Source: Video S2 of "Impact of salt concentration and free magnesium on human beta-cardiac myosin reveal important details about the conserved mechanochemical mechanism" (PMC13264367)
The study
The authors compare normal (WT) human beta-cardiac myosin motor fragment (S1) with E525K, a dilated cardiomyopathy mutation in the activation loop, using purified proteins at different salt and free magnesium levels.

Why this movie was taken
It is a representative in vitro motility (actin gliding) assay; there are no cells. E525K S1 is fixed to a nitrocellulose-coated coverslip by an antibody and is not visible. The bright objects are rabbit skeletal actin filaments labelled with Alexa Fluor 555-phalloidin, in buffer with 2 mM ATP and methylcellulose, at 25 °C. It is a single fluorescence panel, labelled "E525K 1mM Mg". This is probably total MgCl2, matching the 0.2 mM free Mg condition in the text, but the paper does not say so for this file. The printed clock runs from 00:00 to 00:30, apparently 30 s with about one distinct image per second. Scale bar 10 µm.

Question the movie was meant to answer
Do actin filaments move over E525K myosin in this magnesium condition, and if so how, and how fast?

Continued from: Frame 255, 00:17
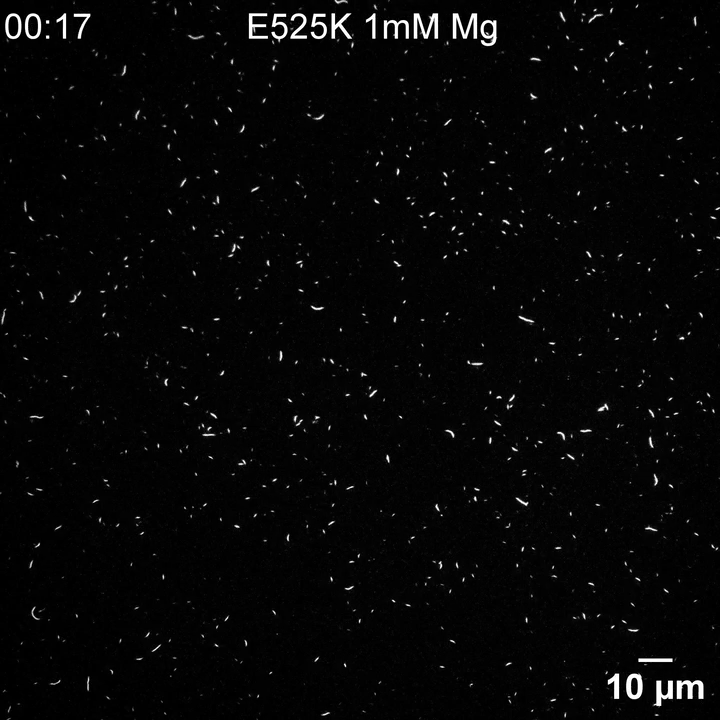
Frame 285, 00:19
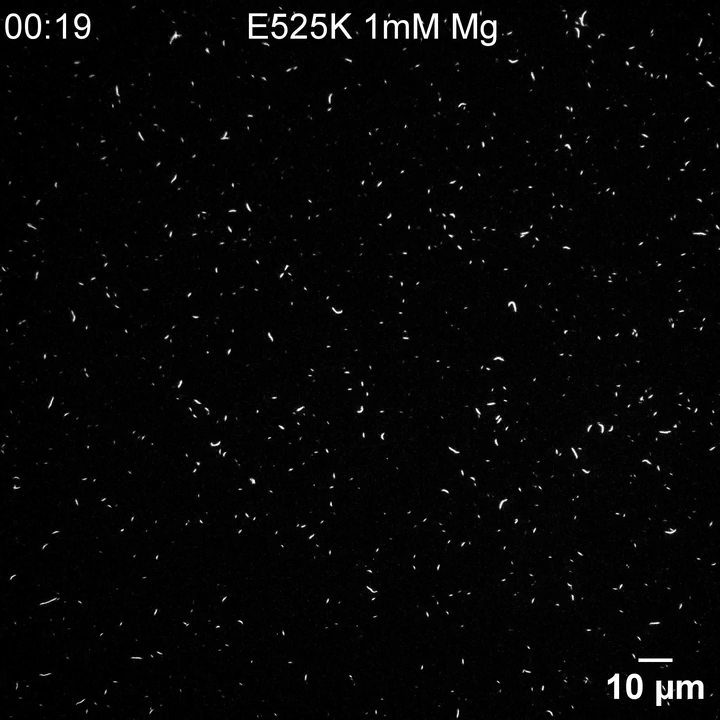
E525K motors keep cycling at the same rate, and separation of the touching pair toward the right edge answers the question left open. Within one second the pair has apparently become two upright filaments with a clear gap, and both then glide downward about 3.5 µm, drifting further apart. That favours brief contact between independent filaments over a stable link, though a third filament arriving between them makes the final pairing less certain.

The longest filament right of centre turns most sharply: it steepens while moving up and left, then its front curls over into a hairpin only about 2 µm across. Such tight bending probably takes motor force, with new heads pulling the tip round as those behind push. The body keeps advancing about 3 µm per second, so the turn costs little speed.

Other well-matched filaments move roughly 2.5–3.5 µm in each second, the two short steps predicted by uneven sampling. An average near 3.8 µm per clock second stands.

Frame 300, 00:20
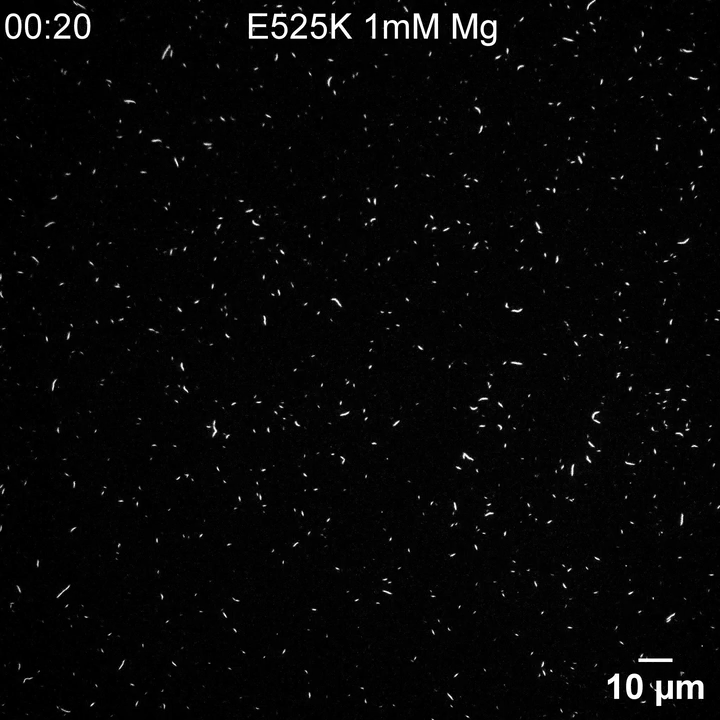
E525K motors carry the hairpin filament right of centre through another turn, and probably break it. Its front, last seen curling downward, appears to have swept round to point right. It now shows as a short piece and a longer curved one with a gap of only about 1–1.5 µm. The two share the parent's brightness, about one third and two thirds, and no other visible filament was close enough to supply the short piece. Motors pulling on both arms of so tight a bend could snap it, as motor forces fragment gliding actin in other assays (PMC7948409). If so, each piece should keep its own length in coming seconds.

Other traceable filaments advance about 4–5.5 µm, so the long step predicted for this second arrives and an average near 3.8 µm per clock second stands. Toward the right edge, the three arched neighbours have dispersed: one has probably glided down, and a new C-shaped figure may be one turning filament or two touching. Neither motion suggests lasting arrest by bound motors.

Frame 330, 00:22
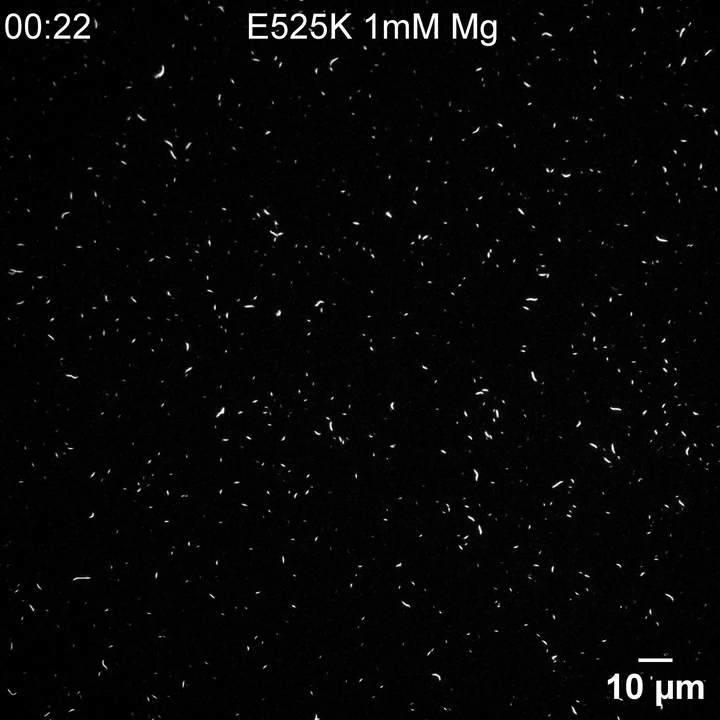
E525K motors drive both parts of the former hairpin filament right of centre onward, which strengthens the case that it broke. Over these two seconds, the longer piece straightens to horizontal while the short one takes its own angle behind and below it, each keeping its brightness, so a dim stretch of one filament no longer fits well. Both keep heading rightward at about 2.5–3 µm per second, as fragments sharing the parent's polarity should.

The C-shaped figure toward the right edge resolves differently. It becomes two filaments, the longer gliding right and the shorter apparently down and left. Two touching filaments of opposite polarity are the simpler reading, since no continuous filament was seen to turn or snap there.

Well-matched filaments advance mostly 2.5–3.5 µm in each second, including the horizontal one below the two pieces, which tilts and is now nearly upright. These are the two short steps expected from uneven sampling, so cycling appears unchanged and an average near 3.8 µm per clock second stands.

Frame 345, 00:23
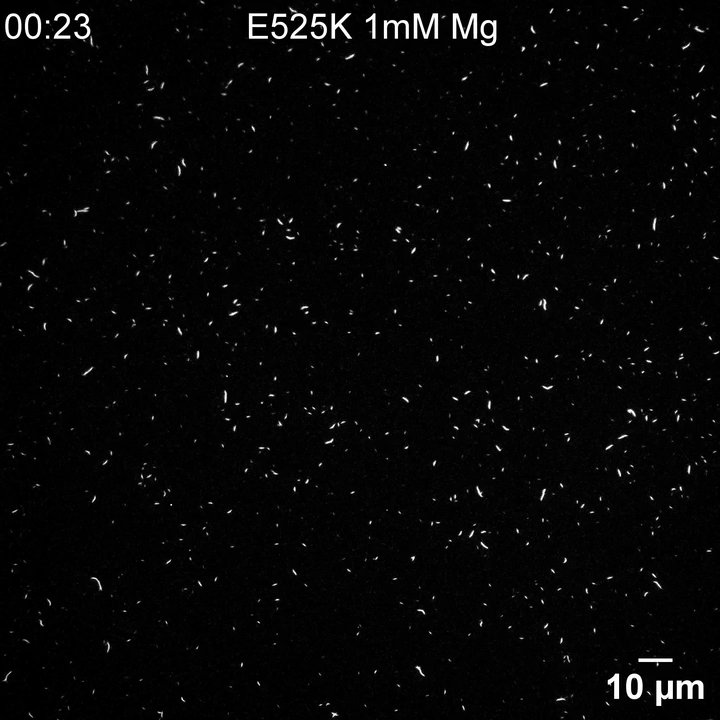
E525K motors carry the two pieces of the former hairpin filament right of centre onward together. Each advances about 4–5 µm rightward and swings upright, and they now lie nearly side by side, only about 1 µm apart. Fragments sharing a parent's polarity should start along the same path at the same rate, so travelling together fits a break; each front can still be captured on a new heading of its own. Their combined brightness still matches the parent, which a chance neighbour would not be expected to give. A filament still folded, with a dim bend, is less likely after two seconds in which the pieces lay at different angles.

The long step predicted for this second arrives, with well-tracked filaments covering about 4.5–5 µm, so uneven sampling still explains the rhythm and an average near 3.8 µm per clock second stands. Steering continues without loss of pace: a filament near the right edge swings from horizontal to steeply tilted, and the nearly upright one below the pair becomes a shallow V, probably as motors capture its front on a new heading. Three close neighbours in the lower right apparently disperse, which argues against lasting trapping by bound heads.

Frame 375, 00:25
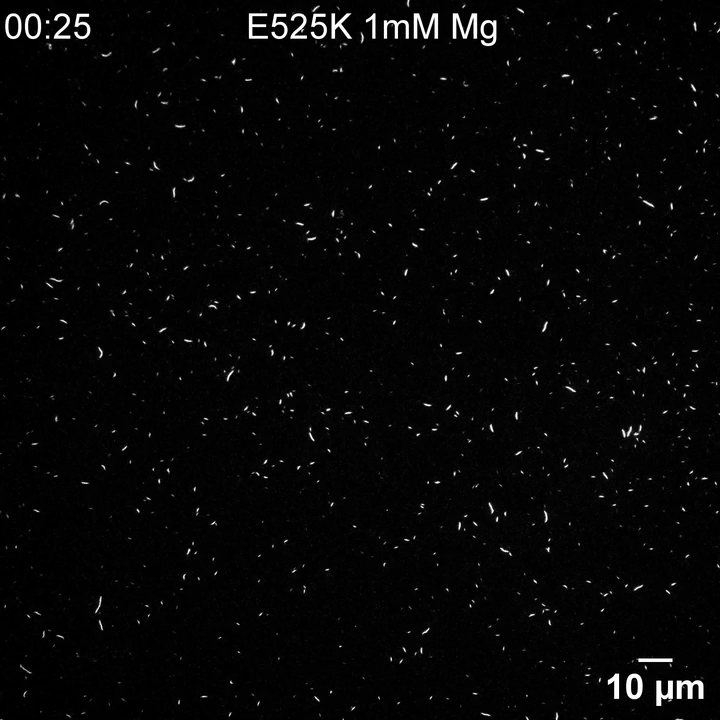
E525K motors now send the two pieces of the former hairpin filament right of centre apart, which makes a break the best explanation. The longer piece, about 3–4 µm, glides downward about 3.5 µm in each second, while the short one climbs away at a similar pace. Each keeps the brightness it had when it first appeared, one third and two thirds of the parent, so the fold did not reopen. Opposite headings do not require opposite polarity here: both came from the same rightward path, and each front was probably captured on a different new heading.

The filament below them shows front-led steering again, passing from shallow V to arch to nearly straight while moving right. A filament nearer the right edge rises, then tilts left, without losing pace.

These and two filaments heading down below them advance about 3–3.5 µm per second, the two short steps expected from uneven sampling, so an average near 3.8 µm per clock second stands. Toward the right edge, several short filaments have converged into a zigzag group. Crossing paths probably explain it; if they disperse, trapping by bound heads is unlikely.

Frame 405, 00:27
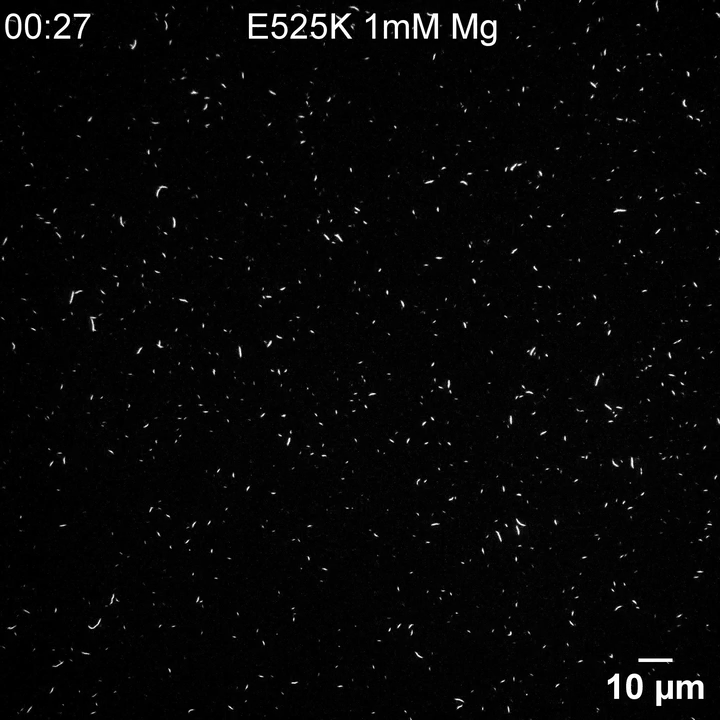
E525K motors keep gliding actin through both seconds, but my timing prediction missed: the long step came one second late. Traceable filaments advance about 3.8 µm, then about 5 µm, instead of long then short. They still change step together, so uneven sampling remains likelier than motors speeding up in unison, but the cycle is not strictly every third second. An average near 3.8 µm per clock second still fits, with the clock unchecked.

The zigzag group toward the right edge disperses within a second, with some filaments moving up and others down, which favours crossing paths over trapping by bound heads. Just above it, a tilted filament turns horizontal and then nearly upright as it travels, probably because motors capture its front on new headings.

In the lower left, a long filament slides down while a shorter one passes upward beside it, consistent with opposite polarities on the same motors. The long one's front then sweeps round through an arc to point up again, a U-turn covering about one full step, so the bend is steering rather than arrest.

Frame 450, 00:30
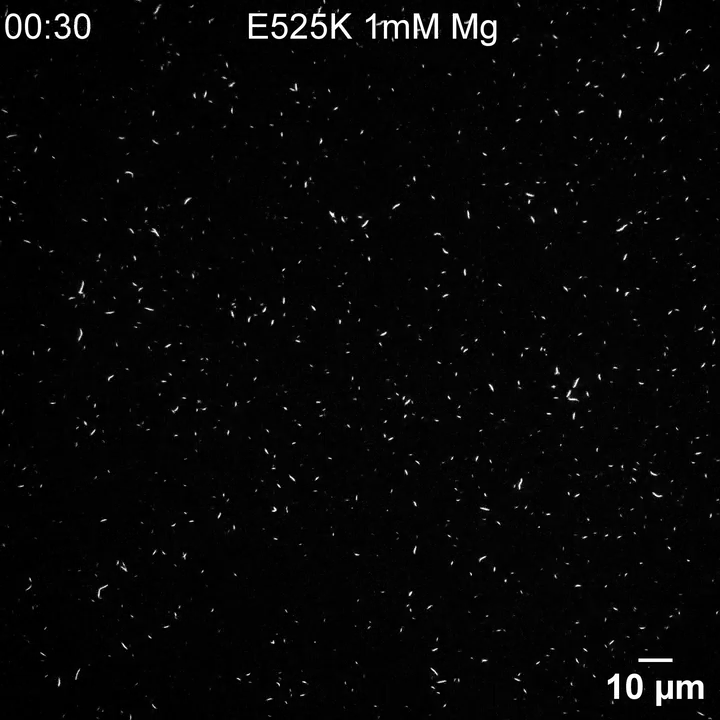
E525K motors are still cycling at the end of the movie. The tracked filaments advance about 3, 3.5 and then 5 µm over the last three seconds. The long step returns three seconds after the previous one, so after one slip the sampling rhythm resumes. Averaged over a cycle, gliding is now about 3.9 µm per clock second, slightly above the 3.6 at the start, so the motors have not slowed.

Right of centre, a bright filament rises, tips over and glides down-left without stalling, as front-led steering allows. It then meets a horizontal neighbour moving left and forms an angular figure, probably by crossing. Two filaments that start in contact in the lower right diverge, one upward and one leftward. The long lower-left filament now climbs, completing the U-turn it began at its arc; its polarity need not have changed, only the heading of its front.

E525K clearly supports sustained, polarity-directed gliding, with no sign of growing rigor-like arrest. The speed looks high for β-cardiac myosin. Without a verified clock, a WT movie or another magnesium level, I cannot attribute it to the mutation or to faster ADP release.

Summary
E525K myosin heads fixed to the glass hydrolyse ATP, bind actin, swing their lever arms and release, so they push free filaments lengthwise. Actin polarity probably sets each heading, with the pointed end leading. At 00:00 a single image could not show activity. By 00:01 filaments had advanced along their own axes, and at 00:05 close neighbours slid past each other in opposite directions, ruling out shared flow. Over the movie, headings are spread evenly in all directions and fewer than 1% of filaments stay in place. Gliding lasted to 00:30 with no slowing, so heads kept detaching and ATP did not visibly run low. Filaments often bent at the front and followed the new path: one turned back on itself by 00:13, and another made a U-turn at 00:27. Two tight bends probably broke: the lower-left hook at 00:02–00:03 and the hairpin right of centre at 00:19–00:20, whose pieces kept the parent's total brightness and later parted. Tangles usually dispersed within seconds, as crossing filaments would. Steps alternated between about 3 and 5 µm in all filaments together. The three companion movies show the same rhythm, so image timing, not the motors, causes it.

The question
The movie partly answers it. Actin clearly moves over E525K in this condition: the 00:00–00:01 displacements, the opposite passage at 00:05 and gliding through 00:27–00:30 show sustained, polarity-directed movement with frequent turns. Filaments average about 3.8 µm per clock second, rising from about 3.6 early to 3.9 late. The same laboratory reported 1.6 µm/s for WT S1 in earlier work (PMC9691020), so the clock may be compressed and needs checking against acquisition metadata. This movie alone cannot separate mutation from magnesium. In the companion movies, on the same kind of clock, WT at 1 mM Mg glides at about 3.2 µm per clock second, E525K at 10 mM at about 1.0 and WT at 10 mM at about 0.4. So magnesium slows both strongly, and E525K is modestly faster than WT at 1 mM. That is consistent with slower ADP release at high free magnesium, which limits gliding in myosin-5b (PMC3662761), but each condition is one representative movie and added MgCl2 also raises ionic strength.

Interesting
1. Filaments become shorter and more numerous. Allowing for dimming, they go from about 400 to 470, mean length falls from 1.9 to 1.5 µm, and those over 4 µm drop from about 25 to 8, while total length falls only about 10%. With the two probable breaks, this points to motor-driven severing, as reported in other gliding assays (PMC7948409). WT at 1 mM shortens too, so it is not specific to E525K. Confidence is moderate. Test: a no-ATP control, faster imaging and two-colour filaments.

2. Filaments from about 1 to 4.5 µm long glide at the same speed within a few percent. Speed is therefore probably limited by head detachment rather than by the number of available heads. Confidence is moderate to high for the observation. Test: plot speed against length at several motor densities, magnesium and ADP levels, for both WT and E525K.

3. Filaments make micrometre-scale turns with little loss of pace. Motors may capture a swinging tip while those behind push. Confidence is high for the turning, low for the mechanism. Test: mark filament ends, image faster, and vary motor density and methylcellulose.

